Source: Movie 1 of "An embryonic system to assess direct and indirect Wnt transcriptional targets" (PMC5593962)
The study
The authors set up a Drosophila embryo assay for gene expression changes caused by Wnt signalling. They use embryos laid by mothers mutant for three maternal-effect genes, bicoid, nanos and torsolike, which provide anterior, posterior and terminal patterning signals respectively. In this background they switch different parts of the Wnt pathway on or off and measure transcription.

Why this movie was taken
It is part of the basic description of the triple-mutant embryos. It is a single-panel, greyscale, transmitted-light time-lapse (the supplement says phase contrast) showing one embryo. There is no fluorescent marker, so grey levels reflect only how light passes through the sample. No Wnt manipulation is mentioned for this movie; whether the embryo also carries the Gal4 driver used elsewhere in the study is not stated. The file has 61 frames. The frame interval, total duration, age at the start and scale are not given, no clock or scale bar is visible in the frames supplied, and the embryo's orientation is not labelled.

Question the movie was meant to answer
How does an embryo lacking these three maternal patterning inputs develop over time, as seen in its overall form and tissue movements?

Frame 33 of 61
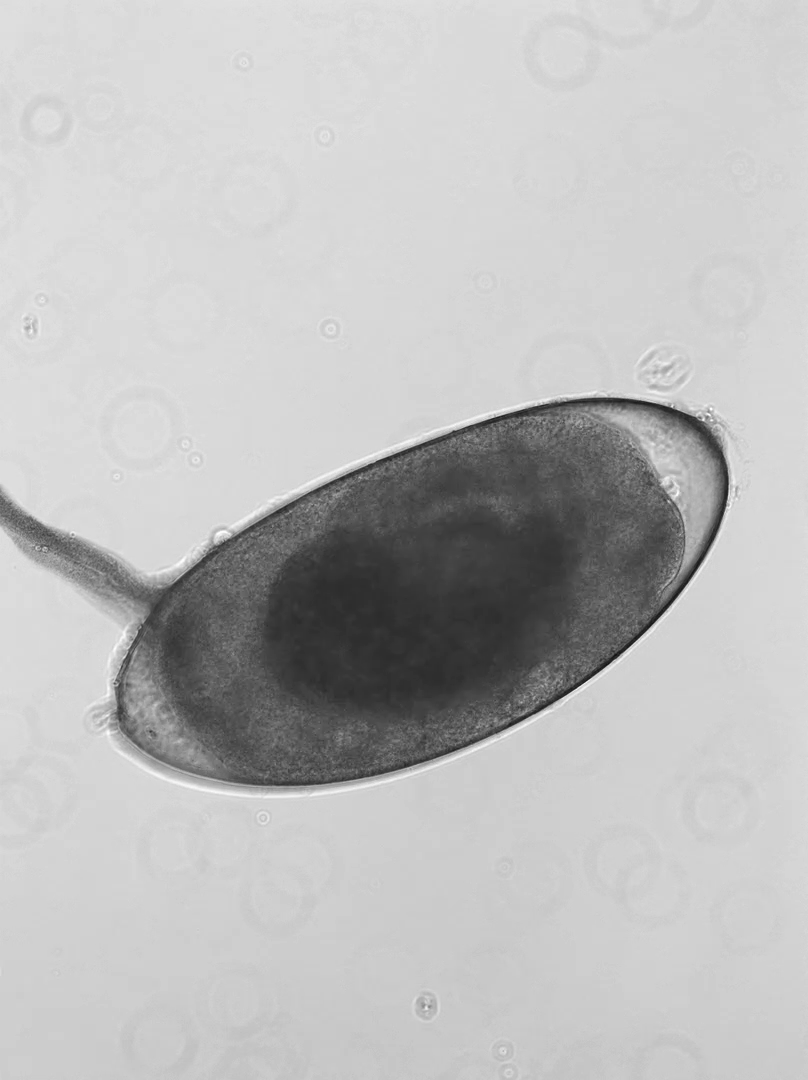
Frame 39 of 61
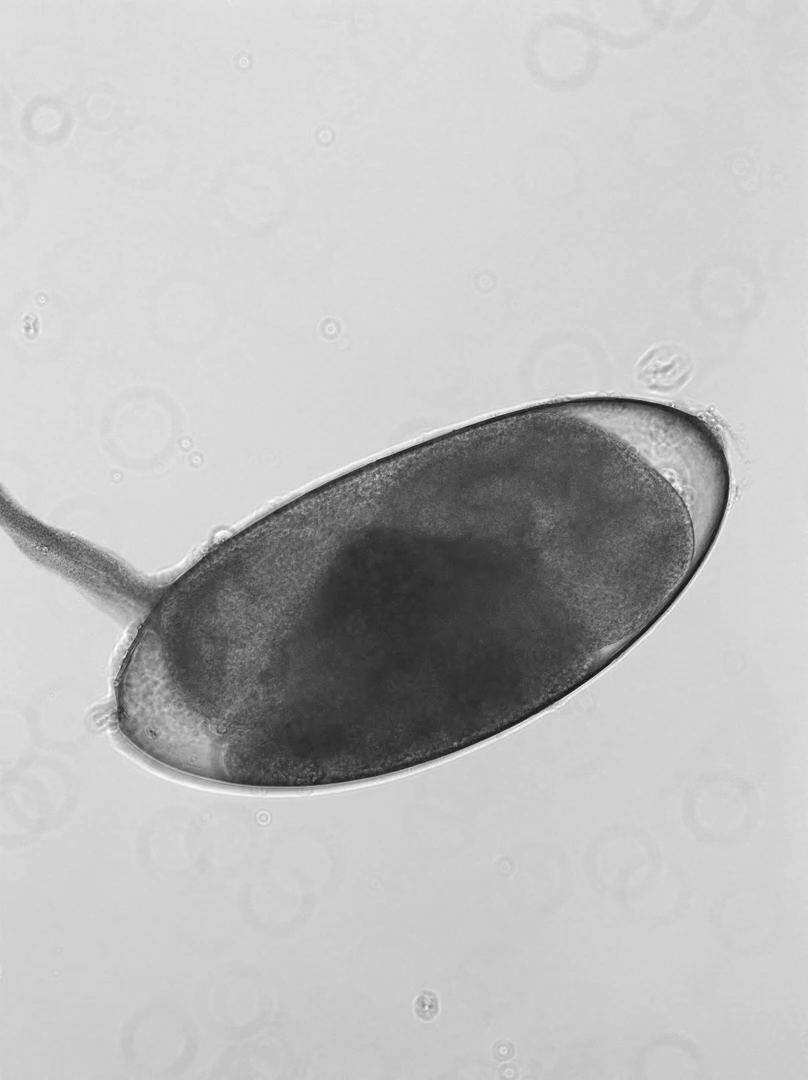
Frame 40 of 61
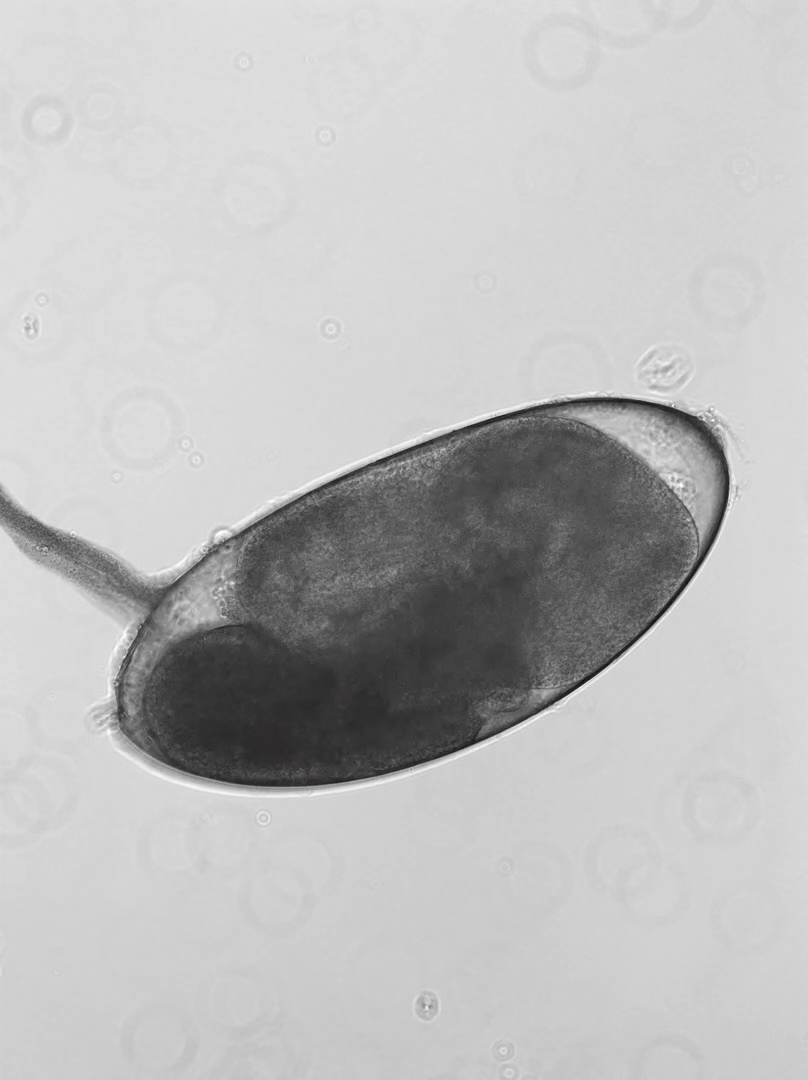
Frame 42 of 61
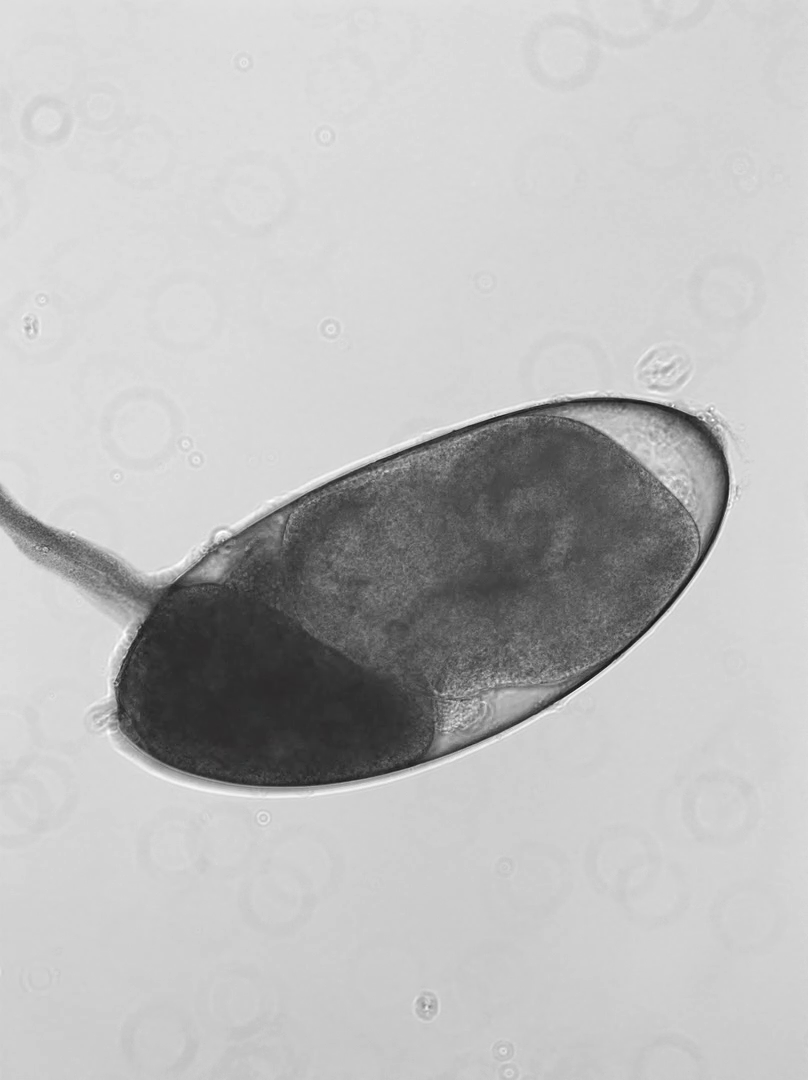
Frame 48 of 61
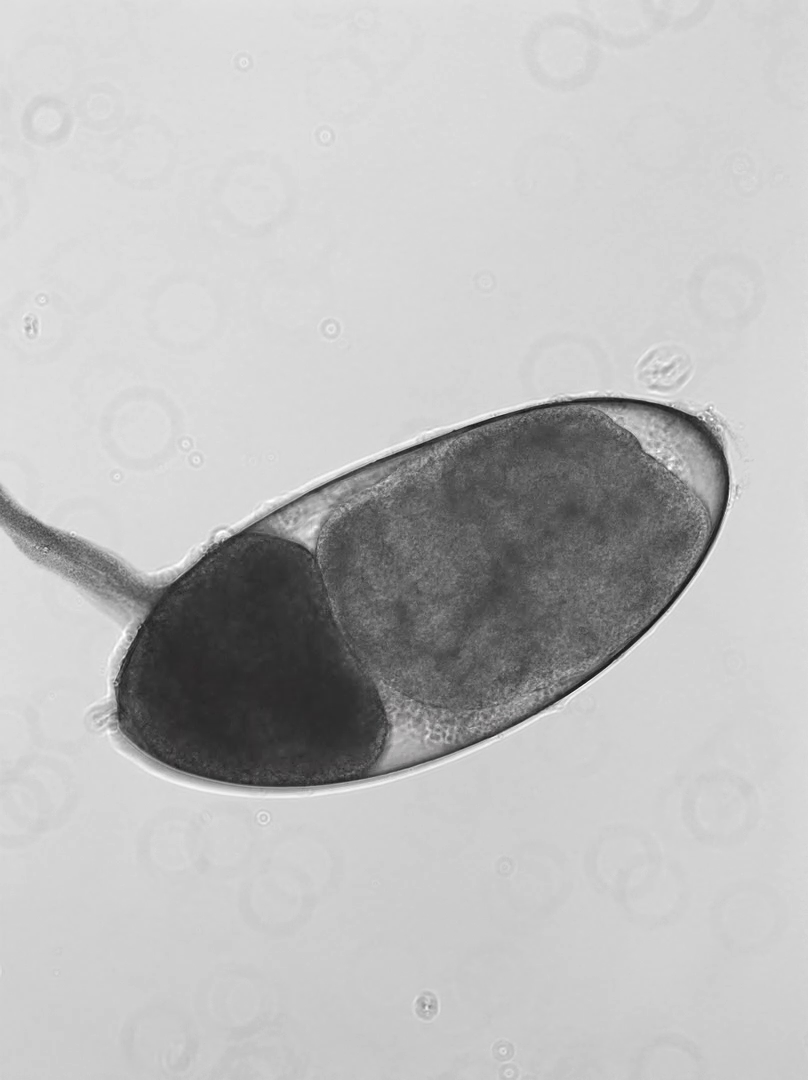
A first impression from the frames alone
The embryo expels most of its yolk as one smooth-edged sac in a few frames after a long period of compaction. The frames show the yolk compacting slowly until about frame 37. It then reaches the ventral shell by frame 39, fills an anterior-ventral lobe by frame 40, and sits as a separate sac in front of a yolk-poor tissue mass by frames 42-43. Yolk-poor material closes behind it and little dispersed yolk is seen. Established knowledge: wild-type embryos keep yolk inside as the midgut and dorsal epithelium enclose it, and loss of terminal signalling should remove most endoderm. Inference: tension builds in the ectoderm and mesoderm while the yolk stays contained, until a weak region stretches or opens and the yolk is squeezed out as a unit. This would be a mechanical instability of an embryo without axial patterning, not a patterned movement. The background does not mention it. Injury or death of this one embryo could also cause it.

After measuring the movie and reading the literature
Yolk abruptly leaves one unpatterned fly embryo
In one fly embryo lacking its head-tail patterning signals, nearly all the visible yolk moved within about five movie frames from the middle to the front of the egg as one mass and became separated from the tissue by fluid; a second embryo reached a similar end state more slowly, so the outcome was seen in 2 of 2 embryos and the sudden move in 1 of 2.

A Drosophila embryo normally keeps its yolk inside: the midgut grows around it and the dorsal skin closes over it (established knowledge). Two embryos could be examined. Both ended with the yolk as a mass at the left end, apart from the tissue; only one showed the sudden ejection the first reader described. There is no wild-type film, tension measurement or marker of the opening, so the cause is untested.

In Movie 1 the yolk-rich centre darkens slowly, though its outline hardly shrinks between frames 25 and 37. At frame 37 the lower surface notches, and at 38 it looks granular and disrupted. By 39 yolk lies along the lower shell; 22% of the dark area lies in the anterior region at frame 37, 95% at 42 and 100% at 44. Its projected area is the same before and after (0.28 and 0.29 of the egg) and it remains one body. Projected area is not volume, and total optical density falls slowly throughout. The background is steady. The tissue left behind is pale and rounded, with a fluid gap before it; granules later appear in that fluid.

In Movie 2 green yolk signal (yolk autofluoresces green; nuclear GFP may contribute) appears at the left surface and fills that end as the right pool drains. This takes many frames, goes through two bridged pools, and leaves a small green spot in the tissue. It repeats the outcome, not the snap. A second embryo on another microscope makes a single accident less likely; death or late failure of both is not excluded.

The best-supported explanation is herniation through a weak or unclosed covering, about 55%. Displacement with an intact covering is the main rival. Eggshell landmarks in Movie 1 put the exit on the anterior-ventral side of the shell, which counts against a simple amnioserosa hernia unless the embryo turned; optical flow could not decide.

The paper cites both movies only for 'highly compromised development' and describes no yolk expulsion in what I read; Figs 1 and 6 do not show it. The nearest paper opened reports extrusion of gut and internal structures, with dorsal herniation, in JNK-pathway mutants. What is left as new is that in this triple mutant the yolk leaves nearly whole and, in the one embryo with landmarks, at the anterior. I rate it a real but modest new case of a known kind.

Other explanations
1. Covering intact: tissue contraction displaces the yolk, still covered, to the anterior (25%). For: smooth rim, near-constant projected area, red puncta over the yolk and a bridge between pools to about frame 215 in Movie 2. Against: in Movie 1 a fluid gap separates yolk from tissue on both sides from frame 42 on, although a thin covering of the yolk itself would not be visible. 2. Death or mounting/imaging injury (15%). For: granules appear outside the tissue; tissue flow falls to about 1-2 px/frame after frame 50 from about 2.3-6 before; no viability marker; both embryos may simply fail late. Against: tissue stays sharply bounded and rounded for about 20 frames, and a second embryo on another microscope ends alike. 3. Rotation or focus making internal yolk look displaced (under 5%): posterior tissue clears permanently while all the dark area relocates. Rotation as an accompaniment, rather than a sole cause, is open. 4. Patterned anterior exit from residual polarity or egg shape: see novel case.

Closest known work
Nearest: PMC10803605 (opened by keyword), Drosophila hep/JNK and mys/integrin embryos: amnioserosa and epidermis detach and retract; in hep mutants gut and internal structures are eventually extruded, with dorsal herniation. Same: internal contents leave after loss of a covering. Differs: different mutants, dorsal exit, gut and organs rather than yolk as one mass. What is left as new: the yolk leaving nearly whole, at the anterior of the egg, in bcd nos tsl embryos (sudden in 1 of 2). Others opened by keyword: PMC9553006, septate junction mutants, epidermis tears from amnioserosa late in closure; PMC4718732, crumbs, yolk autofluoresces green and amnioserosa integrity needs integrin attachment to the yolk sac; PMC3828757, Tribolium zen1 RNAi, a contracting amnion crease displaces underlying yolk as a bulge; PMC9574642, review, amnioserosa covers the yolk sac; PMC3722180, innexin 3, dorsal holes; PMC3140500, PMC10108703, PMC4978892, no yolk expulsion in the passages returned. PMC13320849 (search result only): yolk extrusion in C. elegans, mechanism not compared. Ten searches found no description of yolk expulsion in bcd nos tsl embryos.

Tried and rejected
Drift, splices and illumination: rejected. Slow shrinkage of the yolk outline: not found between frames 25 and 37 at fixed threshold, only darkening. Rotation by optical flow and kymographs: inconclusive; median transverse flow stayed below 3 px/frame with no lasting sign, but the lower side moved toward the appendage side at 2.2-2.3 px/frame in frames 36-37, which could be retraction or the start of a turn; no positive control, so not evidence of absence. The early fall of green signal in Movie 2 as yolk loss: rejected, since signal falls to 8,862 px at frame 101 and returns to 26,512 px at 151, consistent with masking by tissue or display scaling; its later fall to 13,709 px at 400 is unexplained. Frame-difference jumps in Movie 2 at 1-10, 150-151: yolk is already at the left in frames 131-149, so the transfer is not made by that jump.

